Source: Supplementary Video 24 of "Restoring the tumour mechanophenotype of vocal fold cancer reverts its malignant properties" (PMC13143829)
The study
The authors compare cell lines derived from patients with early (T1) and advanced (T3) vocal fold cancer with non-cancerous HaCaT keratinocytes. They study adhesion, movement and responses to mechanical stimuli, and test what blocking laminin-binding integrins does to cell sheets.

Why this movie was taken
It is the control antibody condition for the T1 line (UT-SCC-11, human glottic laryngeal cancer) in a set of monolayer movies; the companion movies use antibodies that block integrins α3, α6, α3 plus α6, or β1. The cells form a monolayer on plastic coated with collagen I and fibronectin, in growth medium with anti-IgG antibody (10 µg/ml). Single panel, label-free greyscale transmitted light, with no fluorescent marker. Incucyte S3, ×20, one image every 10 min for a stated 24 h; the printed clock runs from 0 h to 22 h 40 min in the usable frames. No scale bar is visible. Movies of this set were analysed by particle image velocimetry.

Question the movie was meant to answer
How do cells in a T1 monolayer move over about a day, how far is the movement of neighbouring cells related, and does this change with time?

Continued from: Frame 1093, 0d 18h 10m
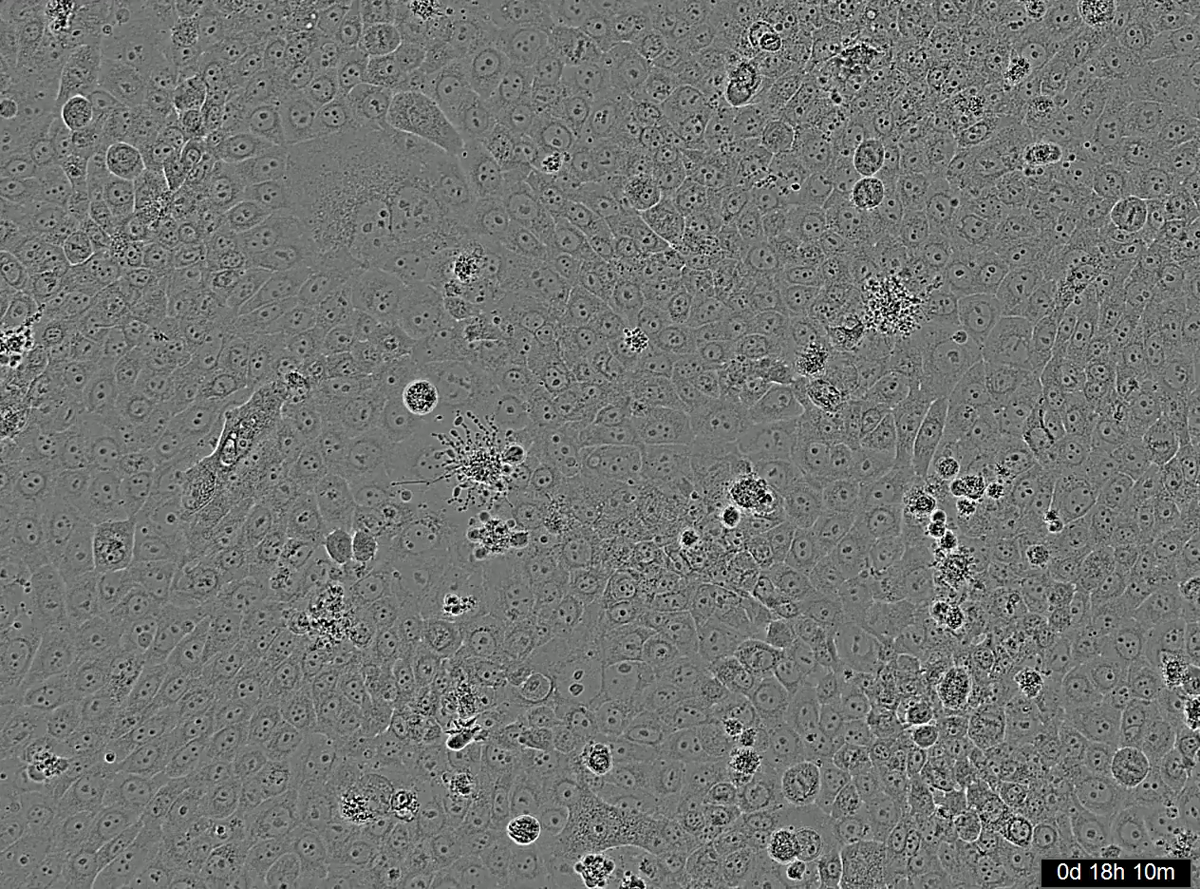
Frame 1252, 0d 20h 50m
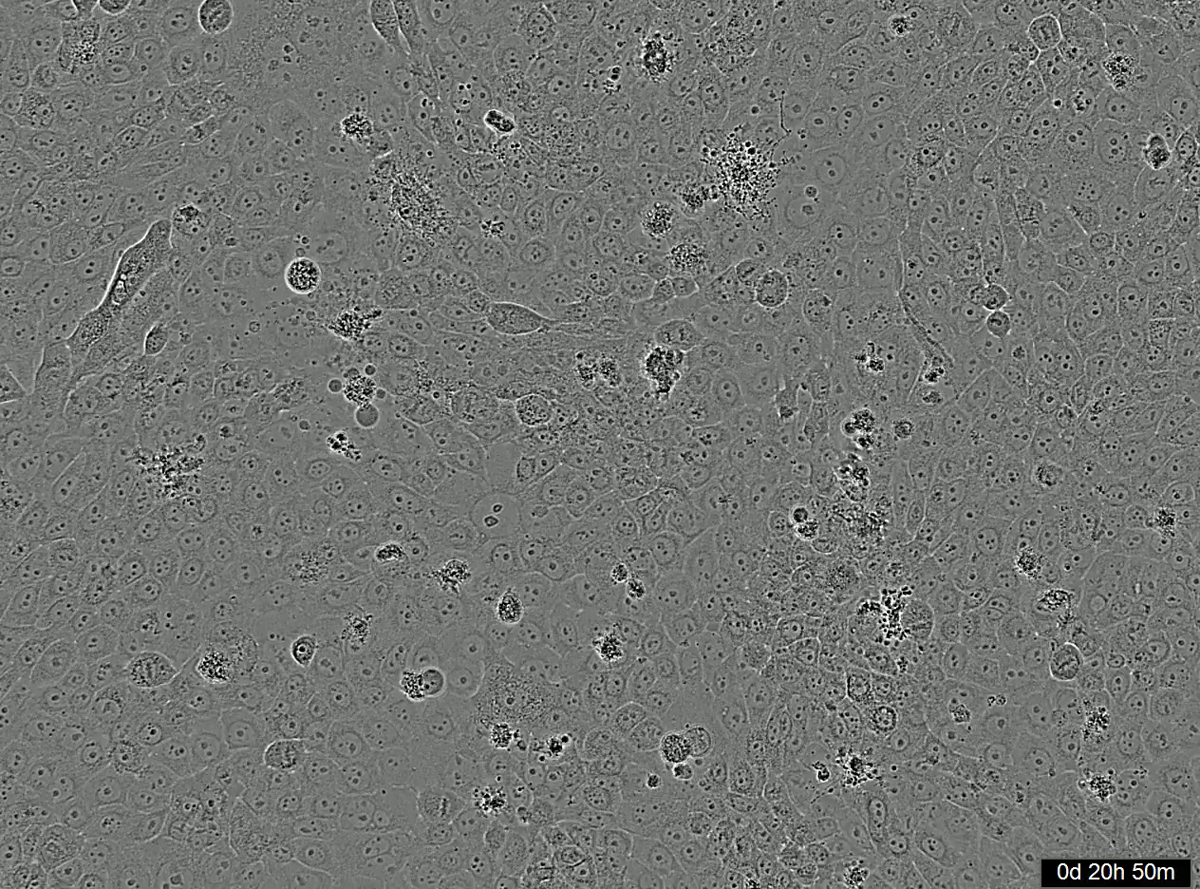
The T1 sheet is still flowing without jamming: most landmarks advance about four cell widths in 2 h 40 min, close to the earlier pace. The overall heading hardly changes, but regions differ again. The giant cell mainly climbs as it is carried to the upper edge, cells at the upper right go about as far left as up, and those at the lower right go more left than up. Alignment is therefore incomplete, as expected if traction is shared through remodelling junctions.

Neighbouring cells right of centre divide in close succession. Two adjacent spindle-shaped cells round only partly by 18h 30m; the lower has divided by 19h 0m and the upper by 19h 20m. Just below, two rounded cells become a column of four daughters by 19h 50m, largely flattened 30 minutes later.

Near the upper centre, a new vesicle cluster shrinks into a compact body by 20h 50m, probably apoptosis, without leaving a lasting gap. The bright granular sphere left of centre keeps its size and texture and shows no chromosomes; it rides with the sheet, as expected of a detached, perhaps dead cell stuck to the surface rather than one delayed in mitosis.

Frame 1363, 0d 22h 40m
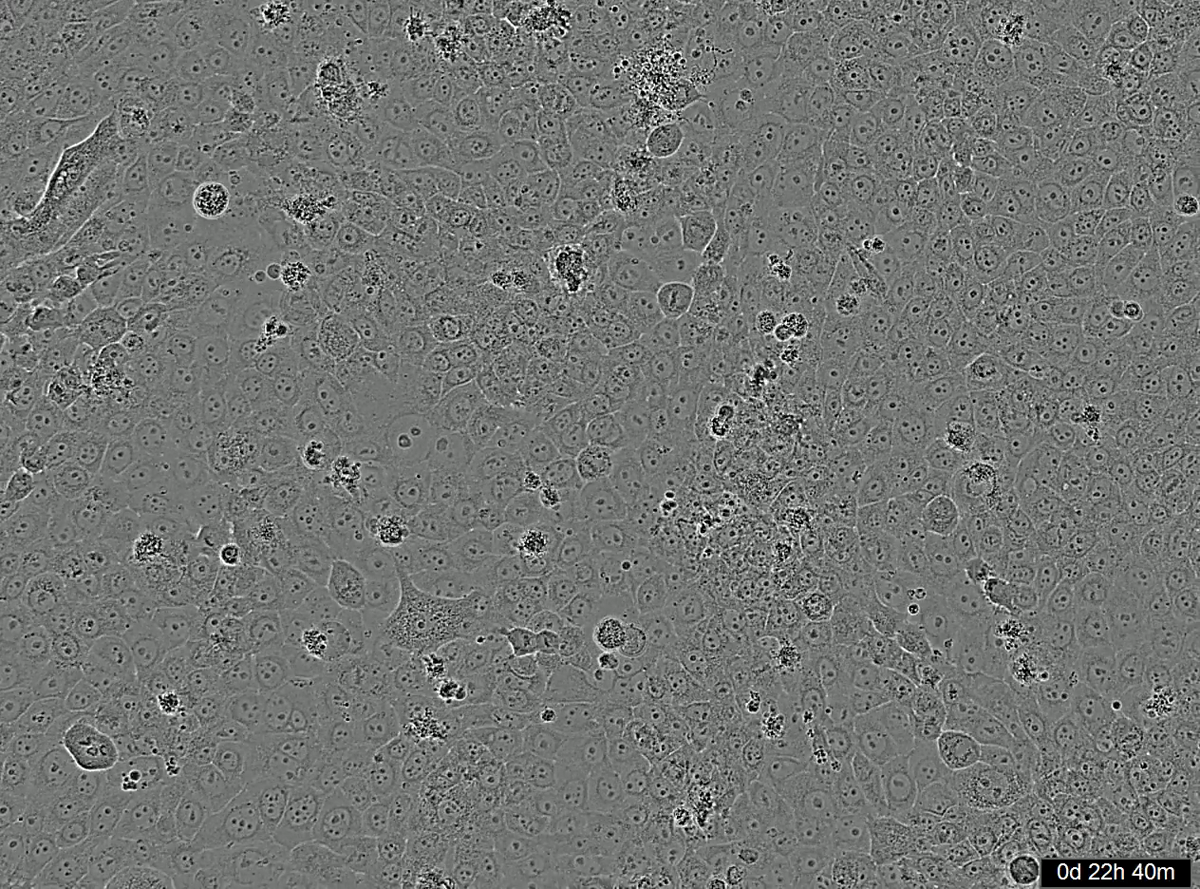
The T1 sheet is still fluid at the end of the movie: landmarks advance about three cell widths in 110 minutes, close to the earlier pace. The giant binucleate cell is carried out over the upper edge soon after 20h 50m; its neighbourhood and the far-left cells climb steeply, as do landmarks on the right, while a band through the centre-left goes about as far left as up. Regional steering over a shared heading fits traction passed through remodelling junctions. Neither jamming nor breakup is visible.

Mitosis still mixes tethered and round cells. A tapered, plate-bearing cell near the centre divides between 21h 20m and 21h 40m. Above and right of it, a teardrop-shaped one divides by 22h 20m, and a round cell at the upper left leaves spiky daughters by 22h 40m. At the lower left, a very large round cell holds an irregular chromosome array, probably polyploid or multipolar.

Right of centre, a vesicle cluster contracts by 21h 20m, then loosens again, so corpse compaction is reversible here too. The bright granular sphere left of centre still rides on the sheet unchanged.

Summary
The T1 monolayer behaves as a fluid but connected epithelium. Cells stay in contact while the sheet streams at about one to one and a half cell widths per hour, never slowing. At first it fans out: the left side goes left as well as up, the right side straight up. Between about 6 h and 12 h these paths converge, and the common heading turns gradually from mainly up to clearly up and left. The likely machinery is integrin traction on matrix, passed between neighbours through remodelling cadherin junctions; neither is visible here. A giant binucleate cell, entering at the lower edge by about 6 h, rides across the whole field and leaves at the top soon after 20h 50m.

Division and death continue throughout. Most rounded cells divide and respread within tens of minutes, with a local burst around 15–17 h. Some divisions fail: one cell splits in three, another's furrow regresses, and one dies after more than five hours rounded. Neighbours leave no lasting gaps, and I saw neither jamming nor breakup.

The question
Largely answered for this field. Movement is sustained and shared across the whole view, well over ten cell widths. Deviations from the shared flow are local: from about 6 h, neighbouring cells' deviations resemble each other over roughly five cell widths and are nearly unrelated beyond about eight; earlier, they form one gradient across the field. Coordination does change with time: the spread of local headings falls from about 20° in the first 6 h to 5–8° after 12 h, while speed rises by about a fifth. Stage drift is an unlikely cause: companion wells filmed the same way move in other directions, and the HaCaT control is nearly still by 21 h. One dip near 12 h probably is a stage shift. T1 sheets with β1, or α3 plus α6, blocked also stream, so antibody effects need replicate comparison.

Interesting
1. Some cells divide without fully rounding: a teardrop-shaped cell by 15h 0m and a doubly tapered cell by 16h 40m. Retained adhesions could guide daughter respreading. I am confident of the shapes, less so of the mechanism. Image tagged integrin and paxillin through mitosis, and compare with the α3 and β1 blocking antibodies.

2. Faulty mitosis is visible and may generate the polyploid cells. A Y-shaped chromosome array gave three daughters at 2h 50m, and a cleaving cell collapsed back into one at 8h 30m to 9h 0m. In heat-stressed cancer lines, cytokinesis failure and fusion make polyploid cells that often divide multipolarly [PMC6721694]; whether that cycle runs here is a guess. Track histone-labelled nuclei and centrosomes across two divisions.

3. Dead cells' remains compact and loosen again (11h 10m to 11h 50m, 17h 40m to 18h 10m, and after 21h 20m) while the sheet stays closed. Dying cells may keep contracting after fragmentation, or neighbours may squeeze them. Death is likely, the force source unknown. Combine a caspase reporter, confocal imaging and ROCK inhibition.

